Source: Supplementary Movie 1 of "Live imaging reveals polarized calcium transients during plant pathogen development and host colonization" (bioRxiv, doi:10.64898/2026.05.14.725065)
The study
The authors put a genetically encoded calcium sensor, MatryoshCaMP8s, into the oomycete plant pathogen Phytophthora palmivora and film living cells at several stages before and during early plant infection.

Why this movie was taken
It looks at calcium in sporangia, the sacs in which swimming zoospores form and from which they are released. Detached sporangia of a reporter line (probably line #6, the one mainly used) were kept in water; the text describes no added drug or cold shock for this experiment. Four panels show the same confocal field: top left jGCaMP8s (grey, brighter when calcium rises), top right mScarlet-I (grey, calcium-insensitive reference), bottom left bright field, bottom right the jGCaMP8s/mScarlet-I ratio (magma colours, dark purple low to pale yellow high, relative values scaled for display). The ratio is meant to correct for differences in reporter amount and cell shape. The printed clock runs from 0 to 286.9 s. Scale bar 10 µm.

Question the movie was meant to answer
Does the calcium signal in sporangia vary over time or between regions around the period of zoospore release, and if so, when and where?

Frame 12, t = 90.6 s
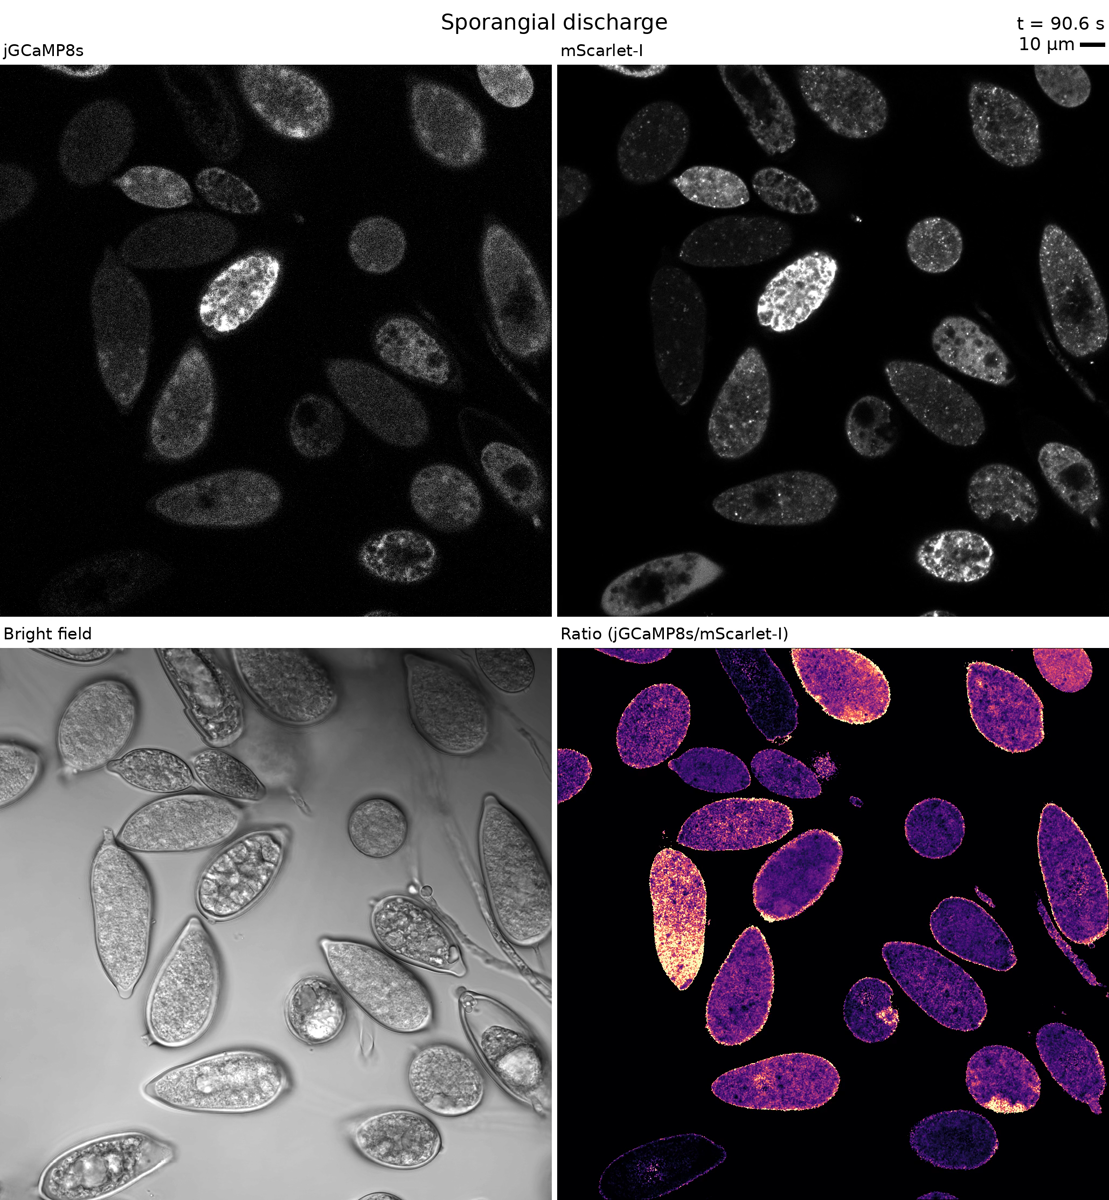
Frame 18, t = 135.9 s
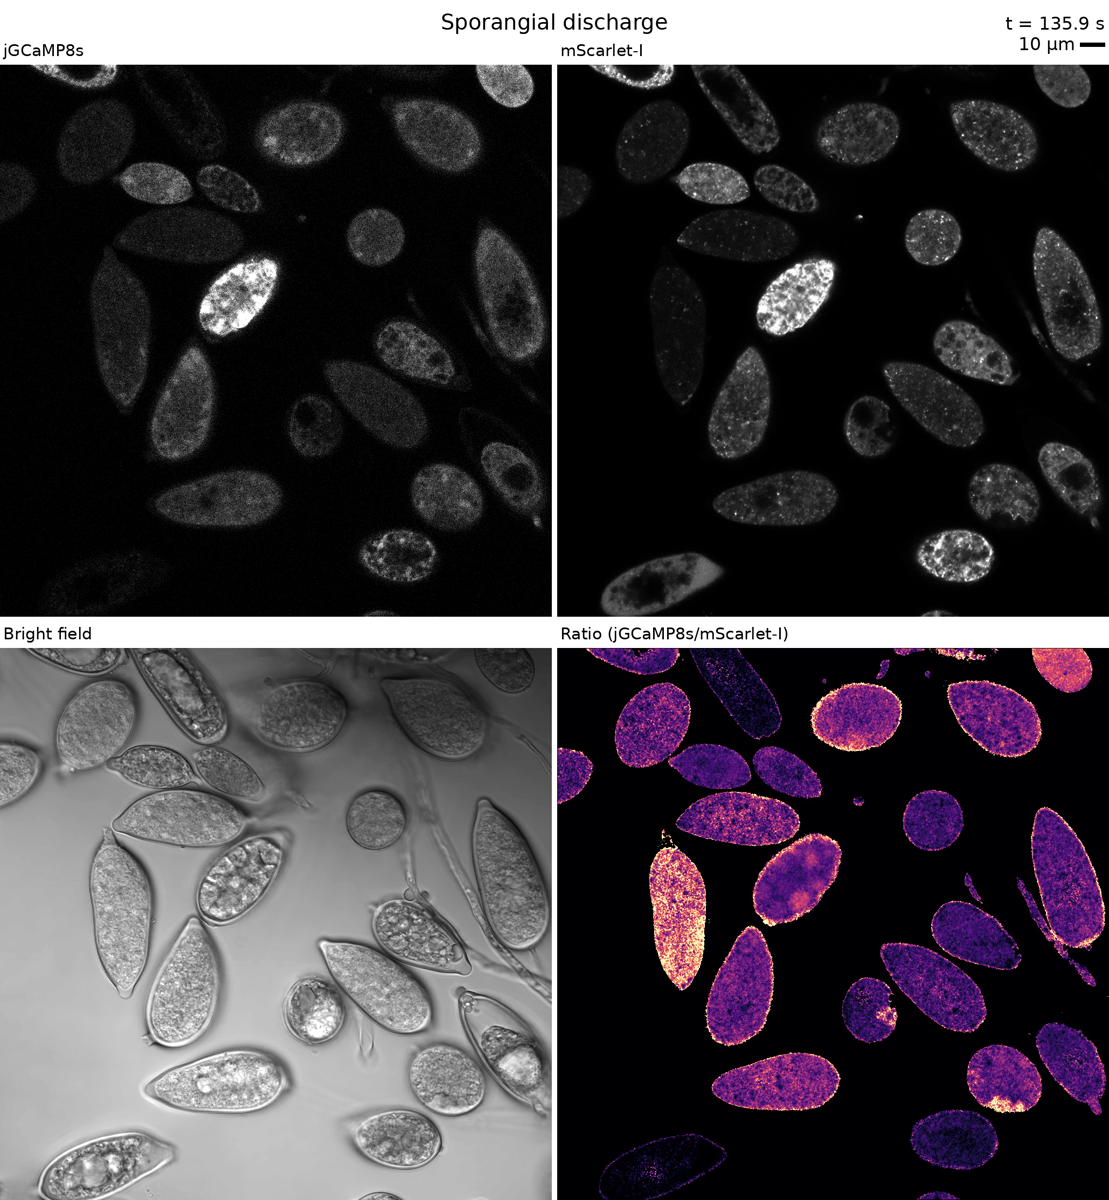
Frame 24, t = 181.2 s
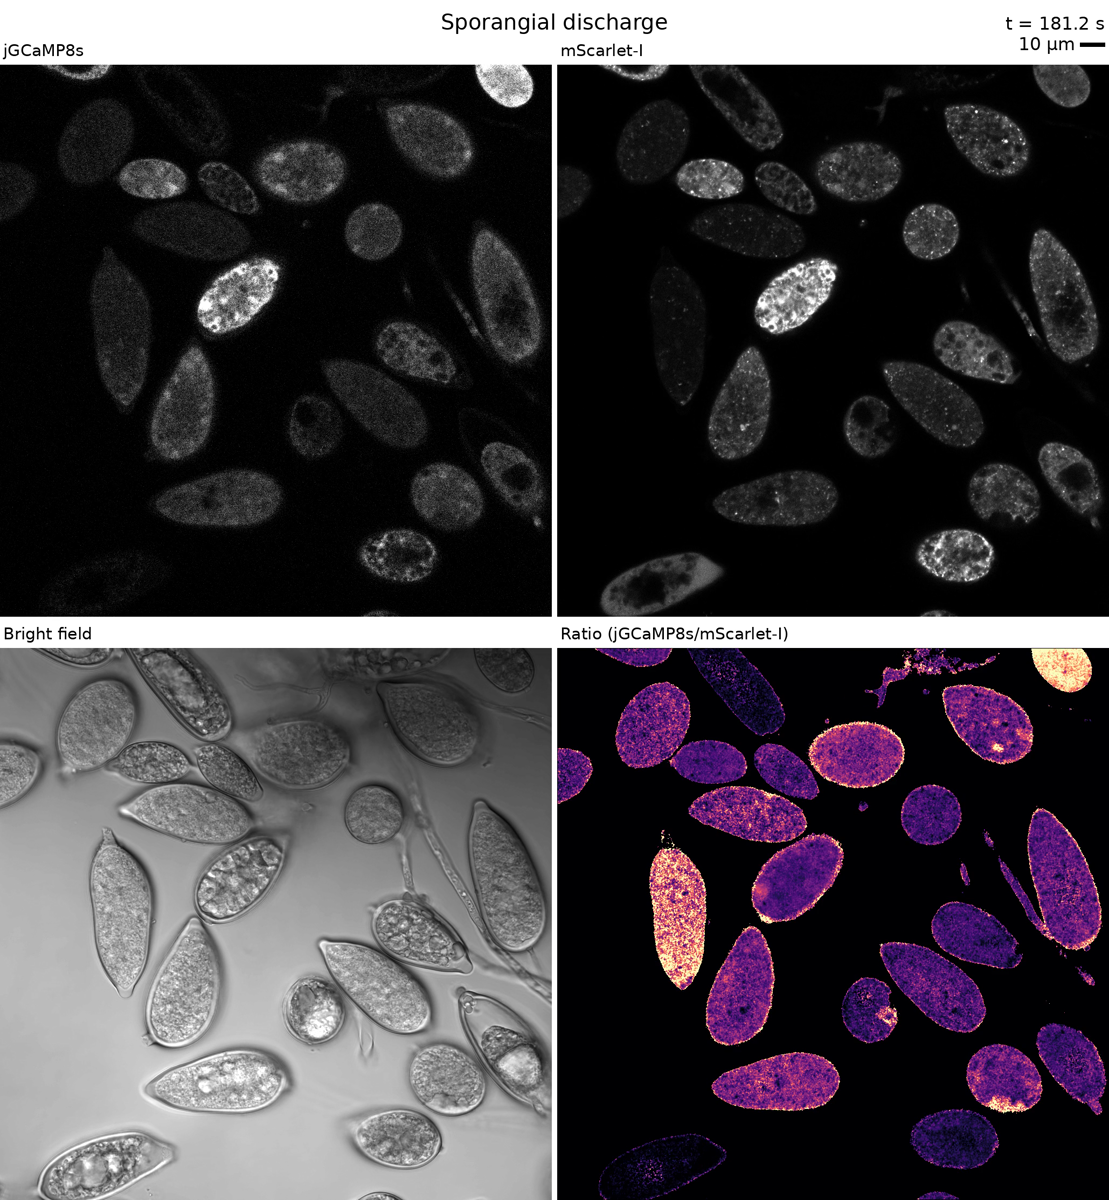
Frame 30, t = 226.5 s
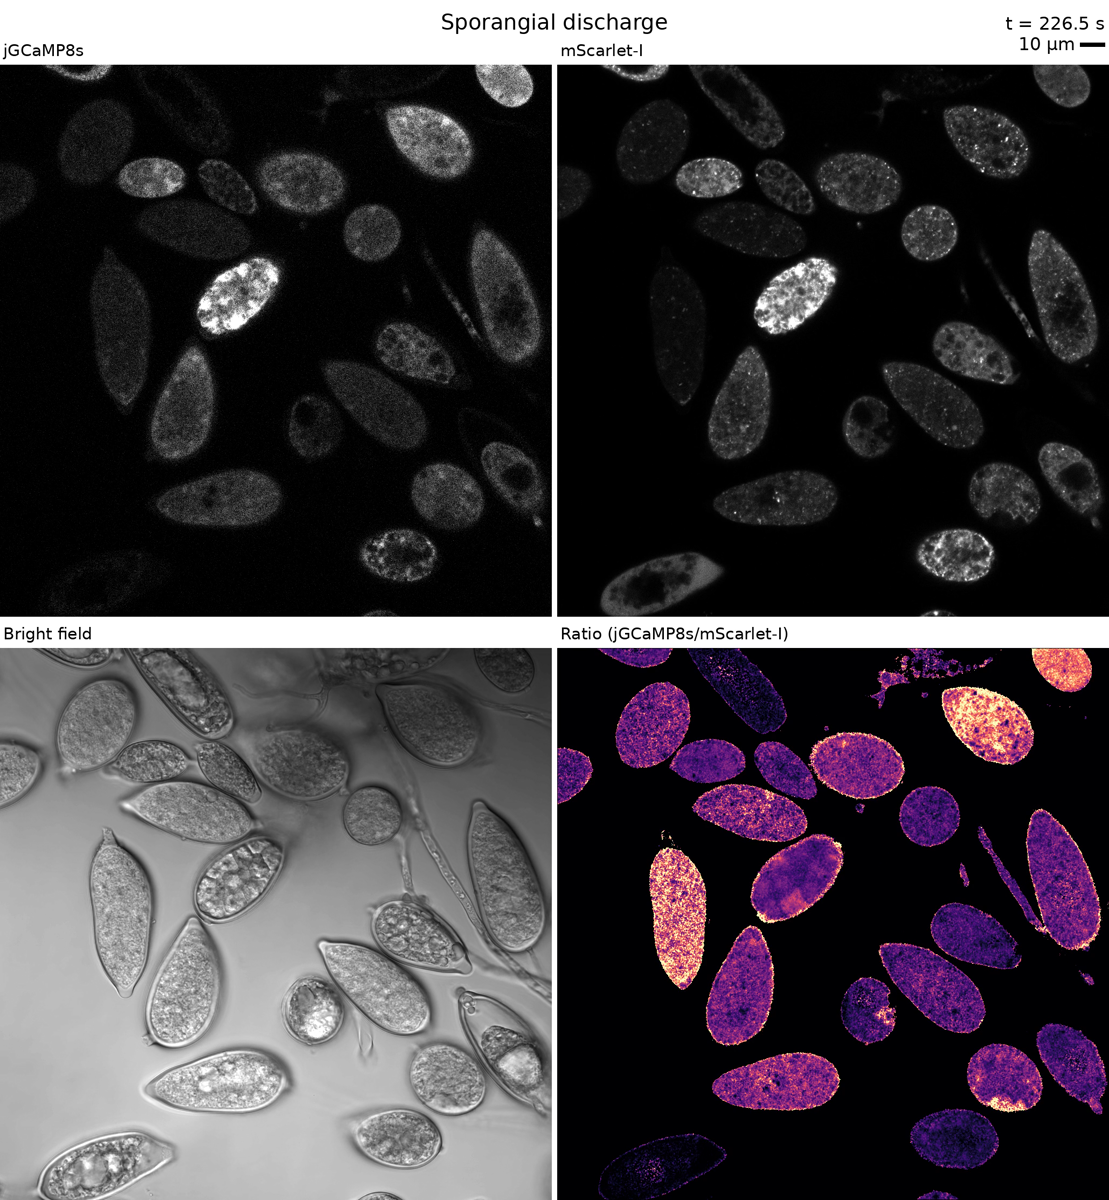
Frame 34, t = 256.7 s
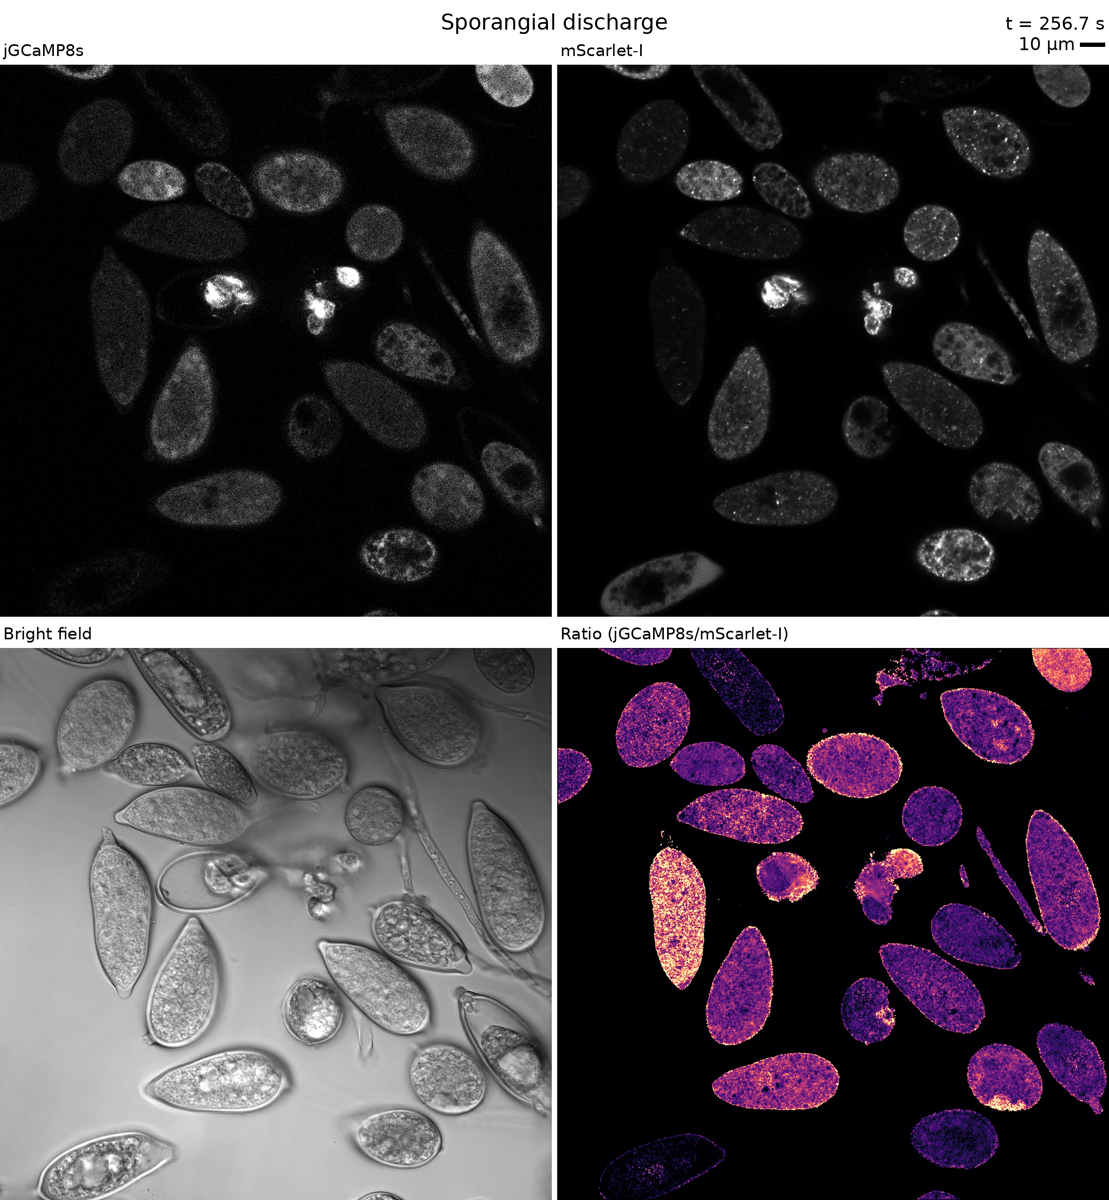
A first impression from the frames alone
Zoospore-sized calcium patches flicker asynchronously inside the sporangium before discharge. Frames: discrete raised-ratio patches appear near 106 s, largely fade, reappear as several at 136 s, fade, and recur at 181-226 s while the core stays low. In the strongest, jGCaMP8s rises without mScarlet-I. The patch at 226 s is 7-9 µm wide and fairly sharp-edged, like one bright-field facet. Known: a continuous cytoplasm usually lets a calcium rise spread. Inference: cleavage is complete and single zoospores pulse independently before release. That would make the patches an optical sign of cleavage and a possible readiness signal. Membranes are not resolved, so local release in shared cytoplasm or compartment motion remains possible.

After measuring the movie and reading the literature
Local calcium pulses before spore release: already reported
In the one spore sac that bursts in this movie, spore-sized areas repeatedly light up with calcium beforehand; the source paper already plots this, and the idea that each area is one finished spore was not confirmed by a boundary test.

A Phytophthora sporangium starts as one many-nucleated sac of cytoplasm and is cut into zoospores shortly before they swim out. The first reader saw calcium patches blink in the one sporangium that discharges here and proposed that single zoospores pulse before release.

What is not settled comes first. Membranes are not stained, only 1 sporangium discharges, and images are 15.1 s apart. The best available substitute, comparing patches with visible compartments, is mostly negative: 3 of 12 comparisons beat shifted maps, and patch contours do not follow visible borders consistently. One-patch-one-zoospore is therefore an inference.

The patches themselves are real in that sporangium. After alignment the ratio rises 10-17 times the quiet-frame noise in main patches 4-8 um across at 106, 136, 181, 196, 211 and 226 s, with weaker ones at 30 s. The largest, S, goes from 149 to 231 display units in jGCaMP8s at 211 s while mScarlet-I stays at 160-166. The 3 domains tested for return all relight in place. Drift, bleaching and scaling do not explain the main ones. Timing is only partly asynchronous: several domains share the 136 s and 211 s frames.

For single zoospores: bright field is already facetted, discharge begins at 242 s, S looks like one facet, and its 7-8 um width is near that of single cysts, about 8.5 um, 3 of which show clear bursts in movie 2. At most 25% of the facetted interior is raised in any of 16 frames, whereas 3 of 3 smooth sporangia that fire reach 76-100%. Against: one smooth sporangium also has 41-45 um2 cortical patches with 2 um edges, so the first reader's own refuting case is partly met, and smooth and facetted sporangia may differ in more than cleavage. I put single zoospores at about 0.6 and shared cytoplasm at about 0.35.

The source paper already reports the core finding. Figure 4 shows this sporangium over the last 75 s; ROIs b and c are the domains I call W and S. The text calls drift unlikely, and the Discussion suggests calcium entry into newly formed, confined zoospores, origin unknown. Figure 2 shows broad cold-shock rises and Figure 5 whole-cyst bursts. Not in the paper: the earlier pulses, the return of S, patch size and the contrast with smooth sporangia. PMC5395580 cites a calcium rise during cleavage in P. cinnamomi; searches found no single-compartment pulses.

Verdict: a true observation, already in the source paper; cause, barrier and any role in release are untested. A membrane dye with imaging at 1 s or faster would settle it.

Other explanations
(1) Local release or entry in shared or incompletely cleaved cytoplasm: about 0.35. FOR: the boundary test is mostly negative; 1 smooth sporangium (top) has cortical patches of 41-45 um2 with 2.0 um edges at 91 and 136 s, and small spots recur in another smooth one (7-12 um2), so size and sharpness do not show cleavage. AGAINST: 3 of 3 firing smooth sporangia also fill broadly, the facetted one never; domains recur in place. Sporangia differ in reporter level and viability, so that contrast is not a controlled one. (2) Focus drift or compartments moving through focus: under 0.05 for the main patches. The sporangium shifts about 1-2 um and turns a few degrees between 90 and 166 s, but S at 211-226 s needs almost no shift, and S ratio follows jGCaMP8s (0.78), not mScarlet-I (-0.27). Weaker domains are less clean: SW and NW correlate with mScarlet-I at 0.48 and 0.29. (3) Scaling, saturation, bleaching: under 0.03. Whole-field rescaling cannot give local patches; interior ratio peaks at 155 of 255; up to 48% of jGCaMP8s display pixels in a main patch are clipped, which understates its rise; the mScarlet-I fall (188 to 160) is slow. (4) Readiness signal: untestable with one discharge; patches exist from 30-136 s and 3 non-discharging sporangia also pulse.

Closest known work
Nearest: source preprint 10.64898/2026.05.14.725065 (opened): same sporangium, same late patches, and the confined-zoospore idea. Left as new: pulses before 181 s, the return of the same domain after 75 s, patch size, and the local-versus-broad contrast with 3 smooth sporangia. PMC5395580 (opened, passages): PpMID1 in P. parasitica; cites Jackson and Hardham 1996 (not opened) for a calcium rise on cold shock and a second during cytoplasmic cleavage in P. cinnamomi, and shows cleavage with FM 4-64. Same: calcium around cleavage. Differs: no per-compartment calcium imaging in the passages read. PMC5322657 (opened, passages): calcium inhibitors and gene expression in P. infestans; no live calcium imaging in the passages read. PMC9500583 (opened, passages): review; no such patches in the passages read. PMC7617832 (abstract opening only, not opened): localised GCaMP transients in Aspergillus; different organism, stage and trigger. Other searches gave no match in titles and openings.

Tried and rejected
Boundary tests: contours against bright-field gradient and mScarlet-I lines gave no consistent excess; compartment maps gave 3 of 12 at p < 0.05, with planted controls found but easy. Edge sharpness as proof of cleavage: rejected, because 3 of 6 smooth-sporangium events measure 2.0 um and one 1.2 um. Fully independent pulsing: rejected, as domains share frames. Recurrence of local patches in smooth sporangia: not a fair comparison, as the top one moves until about 150 s and registers poorly (0.32-0.80). Readiness signal: no test possible. Cyst screen: four cysts passed, one noisy trace (1.46) not counted. An earlier draft counted 2 firing smooth sporangia; it is 3, one cut by the image edge.

